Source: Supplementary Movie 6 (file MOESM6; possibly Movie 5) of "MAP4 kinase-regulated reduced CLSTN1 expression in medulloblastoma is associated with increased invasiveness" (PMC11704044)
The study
The authors examine the expression, subcellular localization and function of Calsyntenin-1 (CLSTN1), a neuronal protein involved in vesicle trafficking and cell-cell interaction, in cultured human medulloblastoma cells, and ask whether MAP4 kinases regulate it.

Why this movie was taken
It belongs to the description of CLSTN1 in living tumor cells. UW228 medulloblastoma cells stably overexpress CLSTN1 tagged with mNeonGreen; the single channel, shown in greyscale (bright = more tagged protein), reports where that protein is. Confocal microscopy, 63x objective, 488 nm laser; one panel. One image every 30 s, 22 frames, printed clock 0 to 630 s. Scale bar 10 µm. The methods mention 24 h of DMSO (solvent control) or a MAP4K inhibitor before imaging; which applies here is not stated.

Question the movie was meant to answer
Where is CLSTN1-mNeonGreen in the living cell, on what kinds of structures, and do these move or change over about 10 min, and if so in which direction?

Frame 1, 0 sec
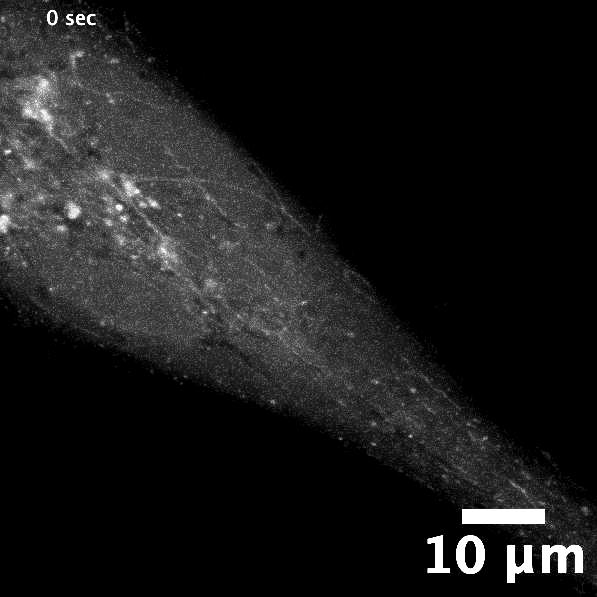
A UW228 medulloblastoma cell is sorting an overexpressed membrane cargo, CLSTN1-mNeonGreen, through its secretory and endosomal compartments. CLSTN1 spans the membrane once. In neurons its cytosolic tail binds kinesin light chain (PMC6896704), coupling post-Golgi and endosomal carriers to kinesin-1, which walks toward microtubule plus ends, usually outward; dynein can carry the same organelles back. The time series will test whether CLSTN1 carriers move here, and in which direction.

At the start, most of the concentrated CLSTN1 sits in the cell body, in irregular clusters and round compartments up to about 1.7 µm across. The clusters are probably Golgi or trans-Golgi membrane and the round bodies endosomes or lysosomes, though no organelle marker confirms this. Thin tubules, some roughly 10 µm long, run between or away from the clusters, and many follow the cell's long axis, as membranes drawn along microtubules would. Small puncta and short streaks continue into the tapering process, so some CLSTN1 membrane already lies far from the central pool. The dim haze is about a third brighter over the smooth, vesicle-free domains flanking the clusters, probably nuclei, than in the cytoplasm beyond them. ER or plasma membrane in focus would not give that; a cleaved, soluble tagged fragment could, as could out-of-focus membrane where the cell is thick.

One frame cannot separate moving carriers from stationary ones, nor outward from inward traffic. The treatment is also unknown, so this state cannot be assigned to normal or inhibited MAP4K activity.

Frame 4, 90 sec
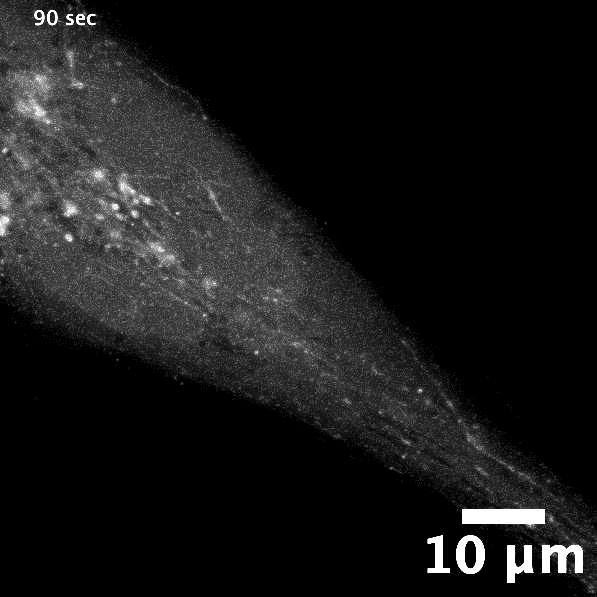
CLSTN1 membrane is being exported from the cell body on a long tubular carrier, the first directional evidence in this movie. A tubule only faint at the start reached from a central cluster along the cell margin at 30 s, roughly 40 µm long. By 60 s its near end had largely left the cluster, leaving a faint tail, and its bright stretch began about 28 µm along the route; by 90 s that stretch began about 43 µm along, in the neck of the process. Its rear thus advanced about 15 µm in 30 s, or 0.5 µm/s. The front advanced at least as far per interval, but it merges with other tubules in the neck and cannot be timed. That is too fast and directed for diffusion and somewhat below the mean outward speeds of 0.6 to 1.6 µm/s reported for APP, a cargo that CLSTN1 links to kinesin-1 in neurons (PMC6896704). Kinesin-1 is therefore plausible, though no motor is imaged, and with 30 s sampling successive tubules sharing one track could mimic a single carrier.

Meanwhile the large clusters hardly move, as expected of an anchored donor compartment such as the Golgi. A short tubule beside them also stays put, while the straight one between clusters has gone, so not every tubule is in transit.

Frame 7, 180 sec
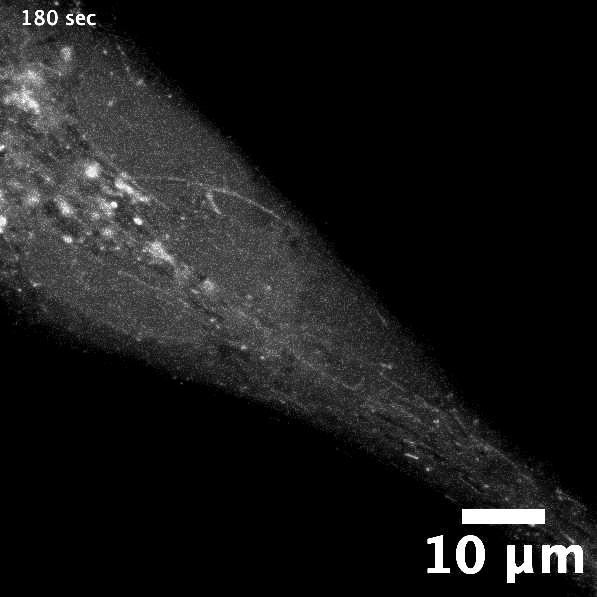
The cell is drawing out a second CLSTN1 tubule toward the process, apparently still joined to central membrane. At 90 s a faint stub of about 5 µm projected from the edge of a central cluster. By 120 s the tubule reached about 14 µm, with a wavy end, and by 180 s roughly 20 µm, curving toward the cell margin and the process. Growth was fastest first, near 0.3 µm/s, then slowed to about half that or less. A motor probably pulls the tip along a microtubule while the base stays anchored. What anchors it is uncertain: at 120 and 150 s the part nearest the cluster is dim, with a gap of about 1 to 2 µm just before the persistent short tubule, and the brighter outer part springs from that short tubule's end in a V. The outer part may therefore have sprouted from the short tubule, although by 180 s a dimmer thread runs from the cluster as well. This could be the stage before a free carrier, like the earlier one, is released.

That earlier carrier had left the neck by 120 s, most simply by continuing outward, though defocus is possible. Short rods and puncta in the neck rearrange every frame, too fast to match reliably, so inward traffic is not excluded. The short tubule persists but bends where the new one passes; crossing or branching cannot be told apart.

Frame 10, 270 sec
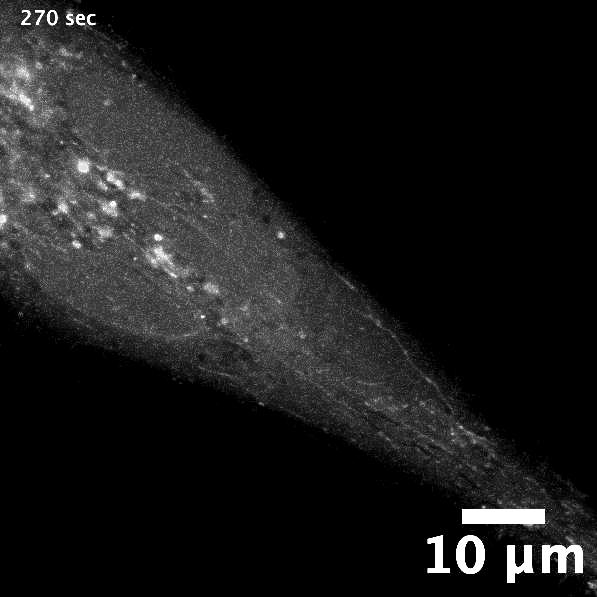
The cell has released the second CLSTN1 tubule and is carrying it outward, completing the step that looked pending. By 210 s its rear end no longer reached the central cluster. Both ends then advanced along the cell margin, reaching the entrance to the process by 270 s. The rear moved about 10 µm per 30 s (0.3 µm/s) and the tip roughly 8 to 14 µm. The carrier stayed about 17 to 20 µm long, so it travelled as a whole instead of growing or breaking up. A second carrier on much the same route suggests a shared microtubule track and kinesin pulling, though neither is labelled.

The round compartments behave differently. One small body crept about 3 µm toward the process, roughly ten times slower, while a larger one shifted about 1 µm the opposite way and the neighbouring clusters stayed put. These are probably endosomes or lysosomes under weak or opposing motor pull. The short tubule was left behind and changed shape, so the two were probably separate membranes.

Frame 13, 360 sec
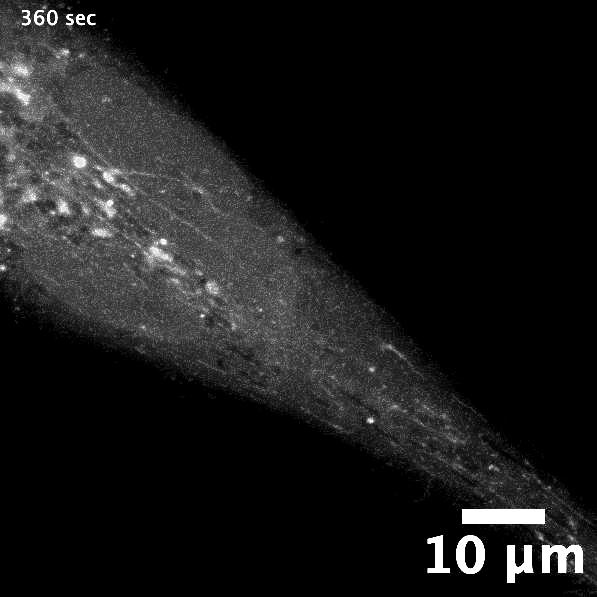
The cell keeps drawing CLSTN1 tubules from its central membrane while the second outgoing carrier changes from a travelling tubule to one that has stalled or split. By 300 s this carrier's rear had advanced another 10 µm or so along the margin. That rear then stopped, and at 330 and 360 s only a short tubule, about 4 to 6 µm with a faint forward extension, lay near the same spot, having slipped back by 1 to 2 µm. Probably the leading part was pulled off into the process and a tail stayed behind. The missing part could instead have left focus, or the remnant could be another tubule.

At the central cluster, a tubule grew straight toward the process to about 12 to 14 µm. Another went from a stub of about 3 µm at 330 s to an arc of about 7 to 8 µm at 360 s, near 0.15 µm/s, where it meets the persistent short tubule; counting both gives about 12 to 14 µm, and overlap or fusion would look alike. On the other side of the cluster, a curved stretch of tubule leading from deeper in the cell body has become distinct by 300 s, so this membrane may extend beyond the cluster.

The small body that had been creeping past the clusters paused after 300 s without dimming, and the large compartments barely move. A separate small body at the cell margin dims and partly recovers in place, more like a change of focus than transport. Bright puncta newly visible in the neck cannot be traced to a source.

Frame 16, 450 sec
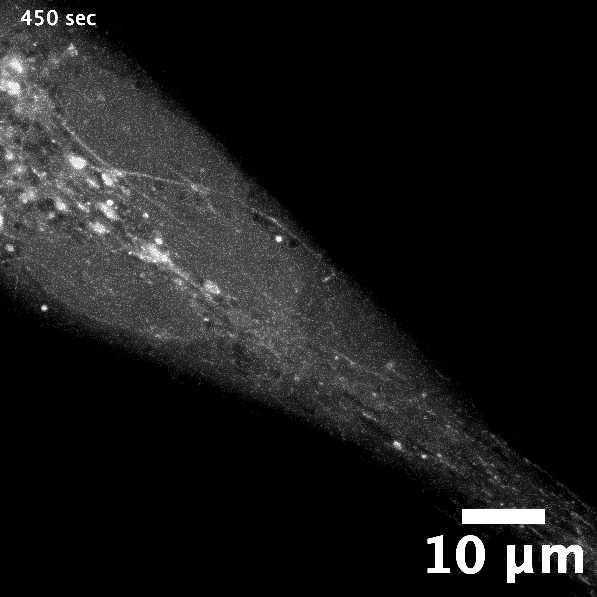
CLSTN1 now fills a long-lived tubule, while other membrane keeps moving out toward the process. The arc seen at 360 s persists and brightens, and it joins the curved stretch on the far side of the central cluster, which has also brightened, making about 20 µm of apparently continuous membrane by 450 s. Its source may therefore lie deeper in the cell body than the cluster I named, with membrane feeding along one track. Its tip ran about 4 µm past the persistent short tubule by 420 s. By 450 s that extension had gone and a segment of roughly 10 µm lay farther along the margin, consistent with scission and outward release, though neither was caught.

The stalled tubule at the neck lengthened to about 10 µm at 390 s, with a fainter tubule reaching it from behind. At 420 s the rod had gone, but a bright spot remained within about 2 µm of the site, at the end of a bent tubule trailing back into the cell, and a spot was still there at 450 s. Part of the membrane may have moved on outward; folding or retraction of the rod fits as well.

A bright neck punctum creeps steadily outward, about 4 µm in 90 s (0.05 µm/s), far slower than the tubules. The small margin body has brightened further in place, so its dimming was probably defocus, not loss of CLSTN1.

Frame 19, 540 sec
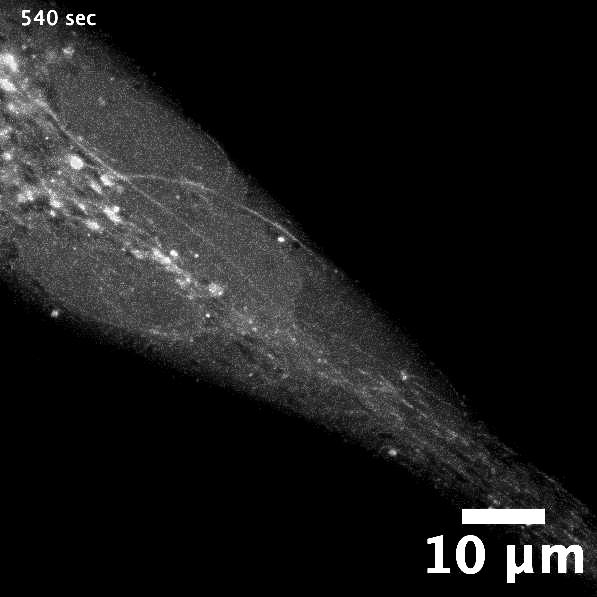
The cell keeps feeding CLSTN1 membrane along its outward route, which now resolves into at least two diverging tracks. The marginal segment seen at 450 s has gone by 480 s, as expected for outward release, and the persistent tubule's own tip already reaches about 17 to 19 µm beyond the fork at 480 and 510 s. By 540 s a bright stretch of about 10 µm, roughly 15 to 25 µm beyond the fork, occupies the old segment's place, separated from the persistent tubule by a faint gap, so it may be a detached carrier or a still-connected tip.

A thin straight tubule, barely visible at 450 s, has become clear and runs at least 15 µm from the central cluster toward the process. It follows the same line as the straight tubule of 330 to 390 s, so this second track too is probably reused, or the same tubule has refilled. Behind the fork, two parallel strands suggest neighbouring tubules on separate microtubules rather than one branching membrane. Their paths skirt or cross smooth, vesicle-free domains, probably nuclei or nuclear lobes.

Round bodies move on a slower scale. The small body beside the foremost central clusters creeps outward again, about 2.5 µm in 90 s. The neck punctum advanced about 2 µm, paused, then came back about 2 µm by 540 s. No other punctum nearby is as bright, so it is very probably the same one: slow but real inward movement, perhaps from opposing motors or elastic recoil.

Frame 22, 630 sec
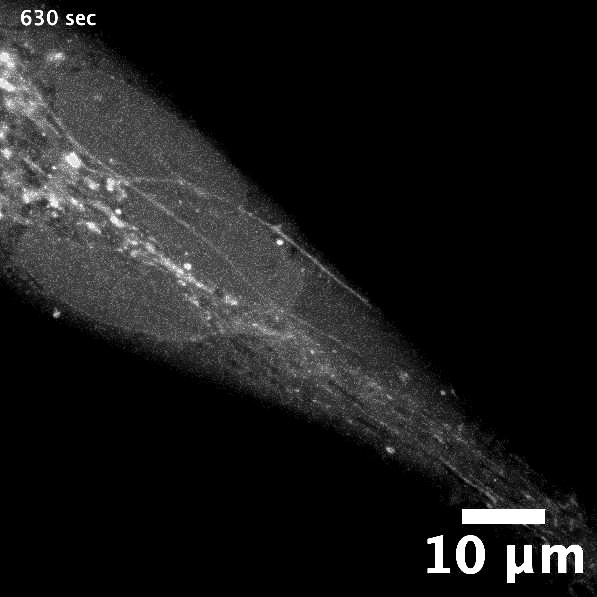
The cell keeps extending CLSTN1 membrane outward as the movie ends, and the earlier gap now looks more like dim tubule than scission. The marginal stretch still seems joined, faintly, to the persistent arc, reaching about 35 µm beyond the fork. The bright tip advanced about 11 µm in 90 s, slowing from roughly 0.2 to under 0.1 µm/s; a dim thread ahead of it at 540 s would make the advance about 7 µm. Slowing is expected if a motor pulls against rising membrane tension, or if its membrane supply is limited. The straight track to the process has also brightened, suggesting more membrane loading, though focus could contribute.

The central clusters are not uniformly anchored: those nearest the process were drawn into parallel strands, and the foremost, like a round body beside it, crept outward about 2 µm. The large compartment deeper in, and a faint spot over the neighbouring nucleus, shifted about 1 µm the other way, so this outward pull is not whole-cell drift. The neck punctum moved out again by over 1 µm, then back about 2 µm, so it shuttles instead of being exported.

Over ten minutes, then, resolvable CLSTN1 tubules moved mainly outward, probably by kinesin, while most round compartments moved slowly and in both directions. Fast inward transport remains unproven, and the unknown treatment prevents any conclusion about MAP4K.

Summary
This UW228 medulloblastoma cell exports CLSTN1-mNeonGreen from a membrane-rich cell-body region, probably Golgi with endosomes or lysosomes, into its process. Thin tubules leave the clusters along the cell's long axis, probably pulled by kinesin on microtubules; neither is labelled. Between 30 and 90 s, one carrier apparently left its cluster and reached the neck at about 0.5 µm/s, unless successive tubules mimic one. A second grew to about 20 µm while apparently attached (90 to 180 s), detached by 210 s and travelled outward at about 0.3 µm/s. From 300 to 360 s it stalled or split, and a CLSTN1 spot still lay at that site at 450 s. From 360 s a tubule persisted, apparently joined to membrane deeper in the cell body. By 630 s it ran, with a dim stretch, about 35 µm along the margin while its tip slowed, and a straight second track had brightened. Round compartments moved far more slowly: one small body crept about 9 µm outward with a pause (90 to 630 s), a large one about 4 µm inward, about half of it shared with the neighbouring nucleus, and the clusters nearest the process were drawn into strands. Later tubules thus tended to stay connected, while early ones left.

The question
Partly answered. CLSTN1 lies in clusters and round compartments in the cell body, in thin tubules extending from them, and in puncta and short rods in the process, over a diffuse haze (0 s). Tubules grow, detach and move, and those that can be followed go mainly outward (30 to 90, 90 to 300 and 540 to 630 s). A wider recording of the same cell shows the process ending, about 110 µm from the central clusters, in a vacuole-rich tip with abundant CLSTN1, so this route leads toward a peripheral pool, though no carrier was followed there. Round bodies creep at 0.1 µm/s or less in either direction. One neck punctum went out about 6 to 7 µm, then back and forth by about 2 µm (360 to 630 s), so slow inward movement occurs, but 30 s sampling cannot follow the small fast carriers or exclude fast inward traffic. Without organelle markers, compartments remain unidentified, and the unknown treatment leaves MAP4K regulation untested.

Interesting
First, successive tubules reuse nearly the same marginal route (30, 180, 450, 630 s) and the same straight line (330, 540, 630 s), suggesting stable, perhaps modified, microtubule tracks. Confidence is moderate. Image tubulin and its acetylation, then depolymerize microtubules or block kinesin-1 binding by mutating CLSTN1's kinesin light chain sites.

Second, late tubules become long and persistent, with strands forming in the central clusters by 630 s. Scission may lag behind pulling, through excess cargo, light stress or treatment; in HeLa cells, inhibiting the Golgi fission factor KIF20A leaves long Golgi-connected tubules (PMC5665954). A slow focus shift could also reveal existing tubules, since the haze and overall contrast rose slightly too. Confidence is low to moderate. Compare expression levels, light doses and treatments using fast volume imaging, and perturb scission machinery.

Third, smooth, vesicle-free domains flank the membrane corridor, clearest at 630 s, and look like two nuclei or lobes. Their haze is about a third brighter than in the cytoplasm beyond, which ER or plasma membrane in focus would not produce. It might include a cleaved, soluble tagged fragment: CLSTN1 is constitutively cut and gamma-secretase frees its intracellular domain, but that domain is normally degraded quickly (PMC3414480), so the tag would have to protect it or be cut free. Out-of-focus membrane where the cell is thick, or autofluorescence, could also contribute. Confidence is moderate for nuclei, low to moderate for cleavage. Add a DNA stain, take z-stacks, immunoblot for fragments and inhibit gamma-secretase.

